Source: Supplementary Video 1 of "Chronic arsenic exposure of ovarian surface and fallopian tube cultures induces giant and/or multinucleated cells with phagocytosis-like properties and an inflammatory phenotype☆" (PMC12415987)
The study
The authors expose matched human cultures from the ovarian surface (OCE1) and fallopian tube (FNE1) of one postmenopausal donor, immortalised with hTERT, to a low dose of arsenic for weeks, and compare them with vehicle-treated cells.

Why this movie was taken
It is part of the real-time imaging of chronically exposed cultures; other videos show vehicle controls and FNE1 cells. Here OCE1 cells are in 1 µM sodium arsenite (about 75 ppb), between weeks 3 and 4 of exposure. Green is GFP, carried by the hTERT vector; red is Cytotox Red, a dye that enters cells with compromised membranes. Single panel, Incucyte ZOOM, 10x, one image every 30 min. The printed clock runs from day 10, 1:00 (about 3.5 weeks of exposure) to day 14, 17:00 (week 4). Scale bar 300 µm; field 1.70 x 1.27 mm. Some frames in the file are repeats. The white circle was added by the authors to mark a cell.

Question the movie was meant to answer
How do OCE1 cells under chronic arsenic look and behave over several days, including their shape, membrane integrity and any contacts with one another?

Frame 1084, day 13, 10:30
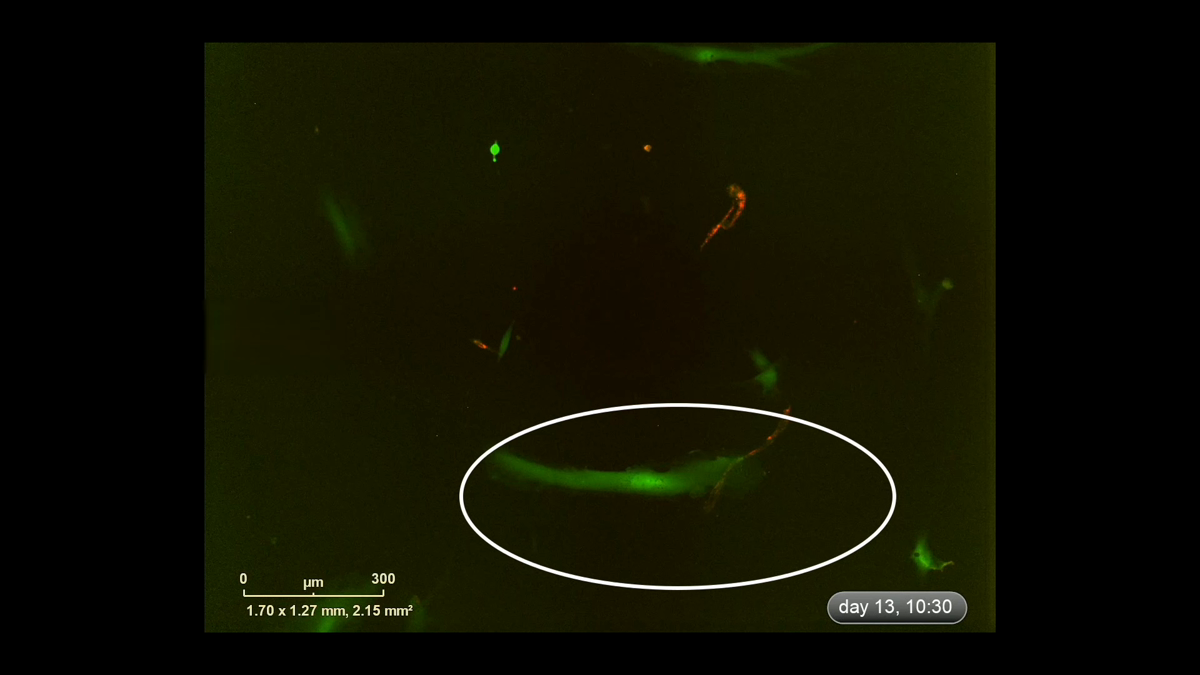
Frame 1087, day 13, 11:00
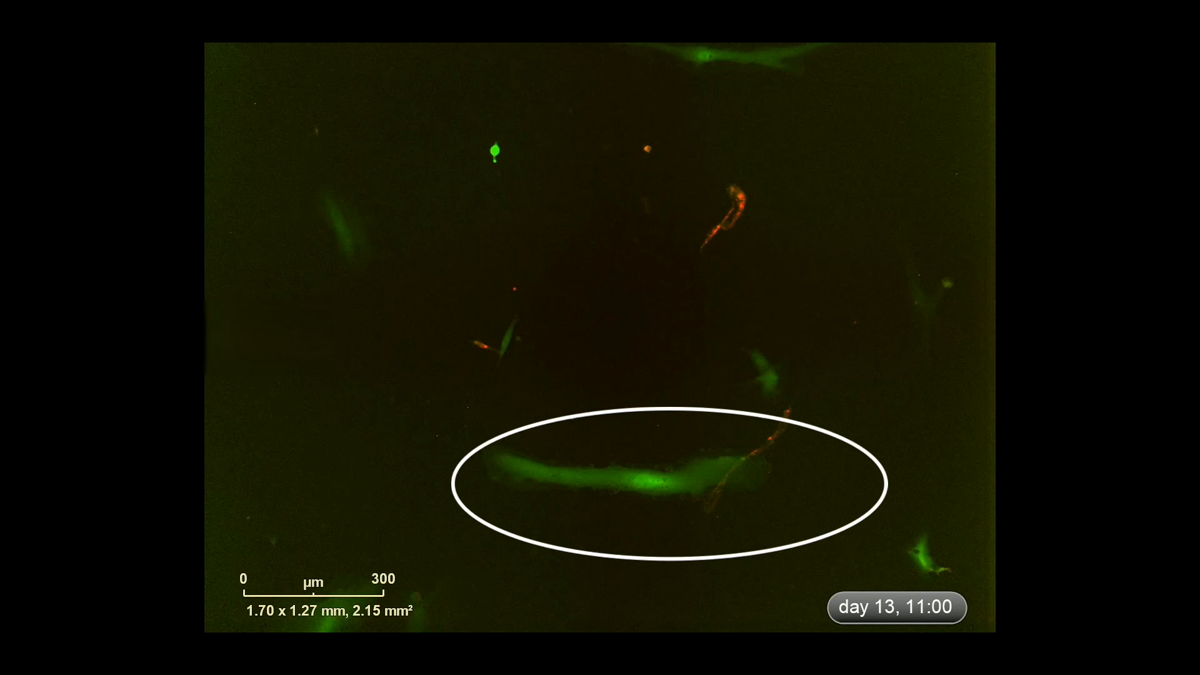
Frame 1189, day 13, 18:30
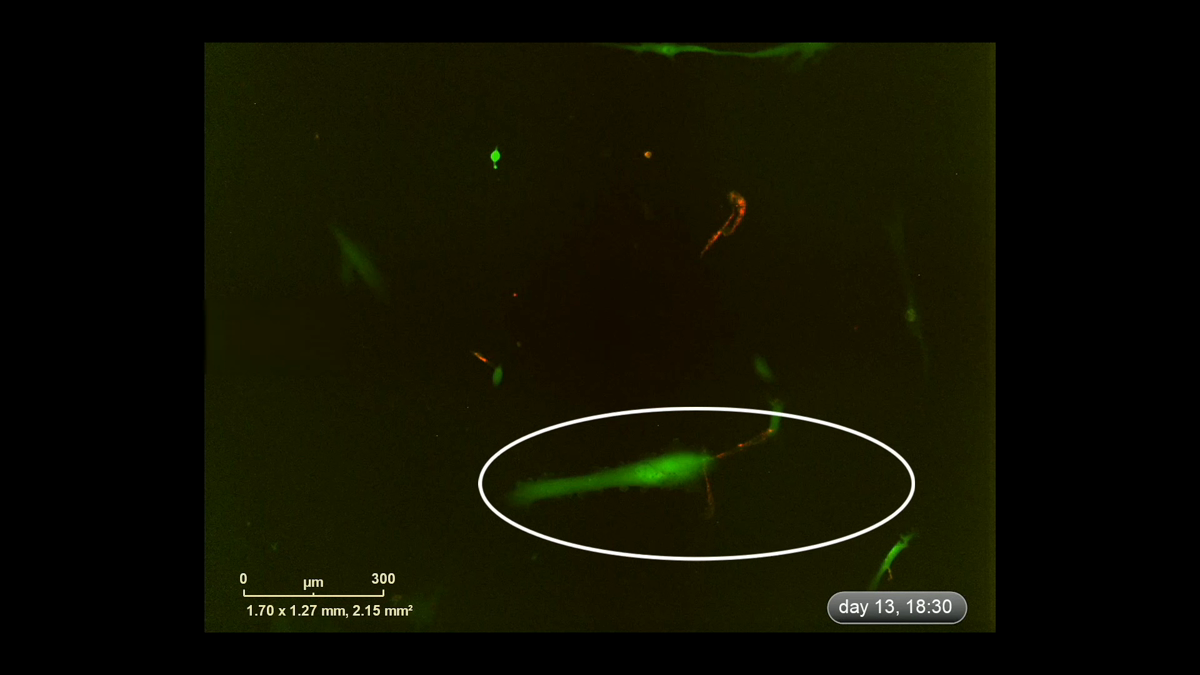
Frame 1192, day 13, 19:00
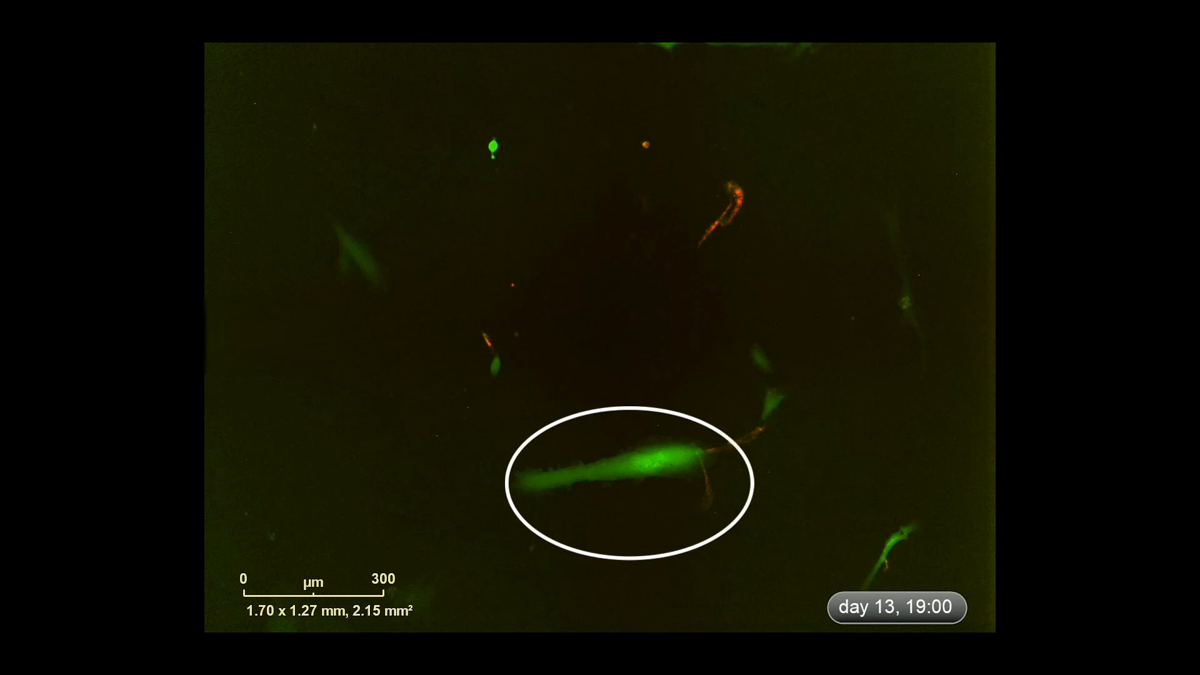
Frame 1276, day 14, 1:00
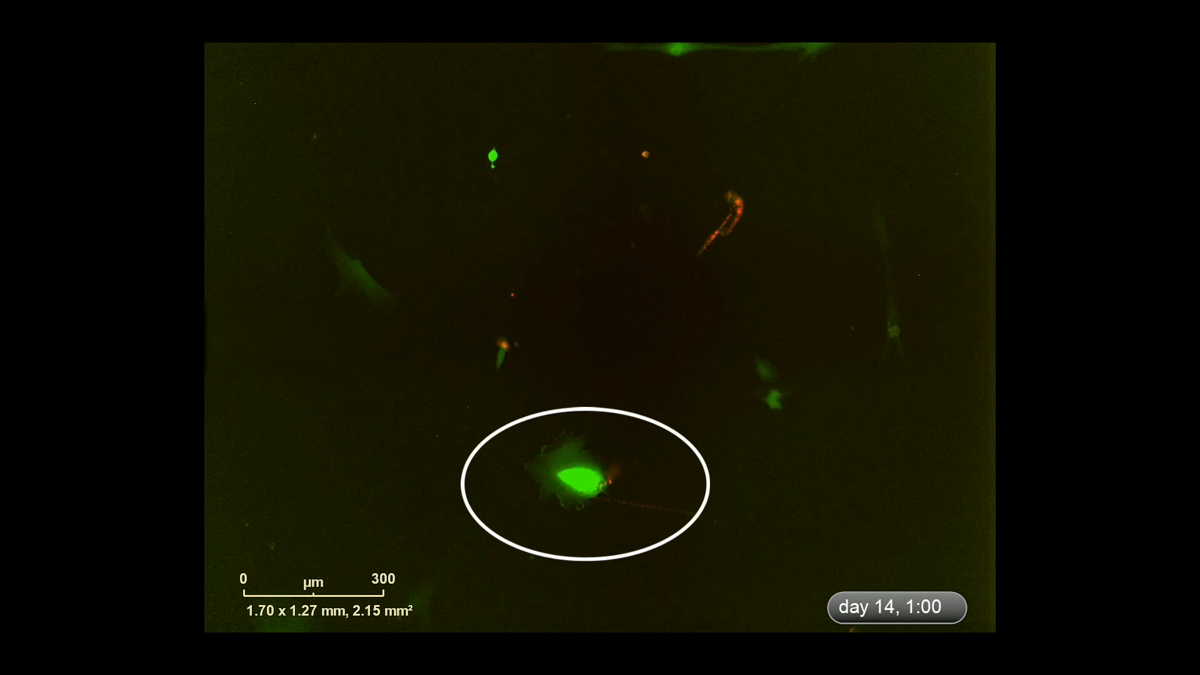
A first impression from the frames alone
Reach, pull, tear, fold, then take in: the giant seems to process a dead remnant longer than its own contracted body. Frames: the lamella crosses the rod by day 13, 10:30, then withdraws and kinks it by 18:30. The giant tows and folds the rod, and its last anchorage fails between 1:00 and 1:30 on day 14. The remnant swings over the skirt, shrinks to specks at the flank by 8:30, and dye-positive specks then lie in a dark pocket that moves into the GFP-rich body by 17:00. Known: phagocytes can bend and fold long targets using actin and myosin. Inference: traction is the mechanical preparation for piecemeal uptake. The sequence takes about 30 h, far longer than typical phagocytosis of small particles. Some of the remnant may simply have been lost.

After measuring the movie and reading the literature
Giant cell stretches and folds a dead strand
In one event, an arsenic-exposed giant cell held a 0.3 mm dye-positive strand by its middle, stretched its anchored end until it let go and sprang back, folded the pieces onto itself and possibly took in part of them.

Untested first. Nothing in these movies marks actin, force, membrane or acid compartments, and there is no z-stack or inhibitor. Cause, mechanism and true internalisation are therefore inferences. Everything below is one event in one giant.

What is seen. A dye-positive strand about 300 µm long lies fixed at both ends. The giant reaches it at day 13, 3:00-6:00, spreads across it and draws back holding its middle; the strand is bent by 15:30 and sharply kinked by 18:30. One end, which a small green cell also touches, is free by about 19:30. The other stays anchored. The giant first shortens from about 650 to 220 µm, then its body moves about 99 µm while the anchored arm gains about 90 µm, to 216 µm.

The strand is very probably under tension. As the arm lengthens by half, its red sum stays flat and its signal per length falls; a masked measure agrees to 1.7-fold. In the last frames before release that measure drops by about 30%, so constancy is not shown for the full stretch. Between 1:00 and 1:30 on day 14 the arm falls from 216 to 125 µm, then 95 µm, without losing signal, while fixed debris moves under 3 px. Stretch and recoil fit best; 30-min sampling cannot time it.

Is it eaten? The pieces fold over the cell, a red remnant protrudes at about 7:00, and none protrudes by 8:00. Specks then ride with the cell for about nine hours, and a dark pocket with red beside it appears. Partial uptake is more likely than not. Against it, my inside/outside red measure is only projected overlap: it read 'inside' at 1351, 'outside' at 1354 and 'inside' again at 1366. Late red is about a third of the two free arms, and falls towards the end. Green is clipped, and the late dark spot cannot be joined to the earlier pocket. Sticking on top remains open.

What it means. That pulling prepares uptake rests on order alone; a moving cell with debris stuck to it fits equally well. Handling debris is not special to giants: small cells here and a neighbour in Video 3 do it. No stretch-and-recoil was seen in Videos 3 or 5 (0 of 2), and vehicle fields cannot test it.

Known or new. The authors report engulfment by this cell; the passages I read give no mechanics. I viewed Fig. 2 and read the supplementary legends; Fig. 1 and Figs 3-7 were not opened. The nearest paper I opened has macrophages reaching out to draw debris in (PMC7262594). What remains new is one measured stretch and release of an anchored strand twice the contracted cell's length.

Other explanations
1. By-product: strand is stuck to a cell that shortens and moves anyway (~55% as the whole account of the pulling; compatible with uptake). For: late stretch (~90 µm) matches body displacement (~99 µm).
2. Pieces stay bound outside or on top (~30%). Not excluded.
3. Most of the remnant lost to medium (~10%). No drifting piece seen; but late inside red (about 4000 above the day-12 level) is only about a third of the two free arms at 1276 (about 11,300), so partial loss, quenching or masking is open.
4. Specks from earlier cargo: an orange particle was taken on day 11. Against: inside red only 500-1000 on day 12; some contribution possible.
5. Slack paid out by the cell (~8%). Against: near-constant red while lengthening, then shortening on release.
6. Splice or drift at 1276/1279 (~2%). Against: landmarks.
7. Strand is a fibre or matrix, not a dead cell: origin precedes the movie, unresolved; would not change the mechanics.

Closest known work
Nearest opened: PMC7262594 (passages): Drosophila macrophages envelop corpses or use filopodia to reach out and draw debris in. Same: reach and draw in dead material. Differs: professional phagocyte in vivo, finger-like filopods. Left as new: measured 1.5-1.9x stretch and one-step release of an anchored strand twice the contracted cell's length, in a non-professional giant, one event.
PMC9632905 (passages): senescent tumour cells overtop and engulf neighbours over hours with F-actin at the prey. Differs: cell prey, no anchored strand in passages read.
PMC12415987 (passages): same cell, engulfment claimed, mechanics not described.
Abstract only: PMC8585483 (myosin-II and Arp2/3 target constriction), PMC12716991 (target tension and trogocytosis), both; PMC3312890 (astrocytes engulf dead cells).
Searches match titles and abstracts, so movies inside other papers could be missed.

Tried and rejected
Whole-region red budget rejected: mixes other cells, text and circle. First landmark boxes missed the debris, redone. Line sums from 1243 to 1276 discarded: the circle crosses the arm. My earlier use of the 1354->1366 outside-to-inside shift as evidence of uptake is withdrawn: the same quantity was already 'inside' at 1351 by overlap. Debris handling as giant-specific rejected: a small cell on the strand end, a small cell with an orange tail, a neighbour in Video 3. Severing, and continuity of the dark pocket into the body, not established. Last panel of a check failed and was not used.

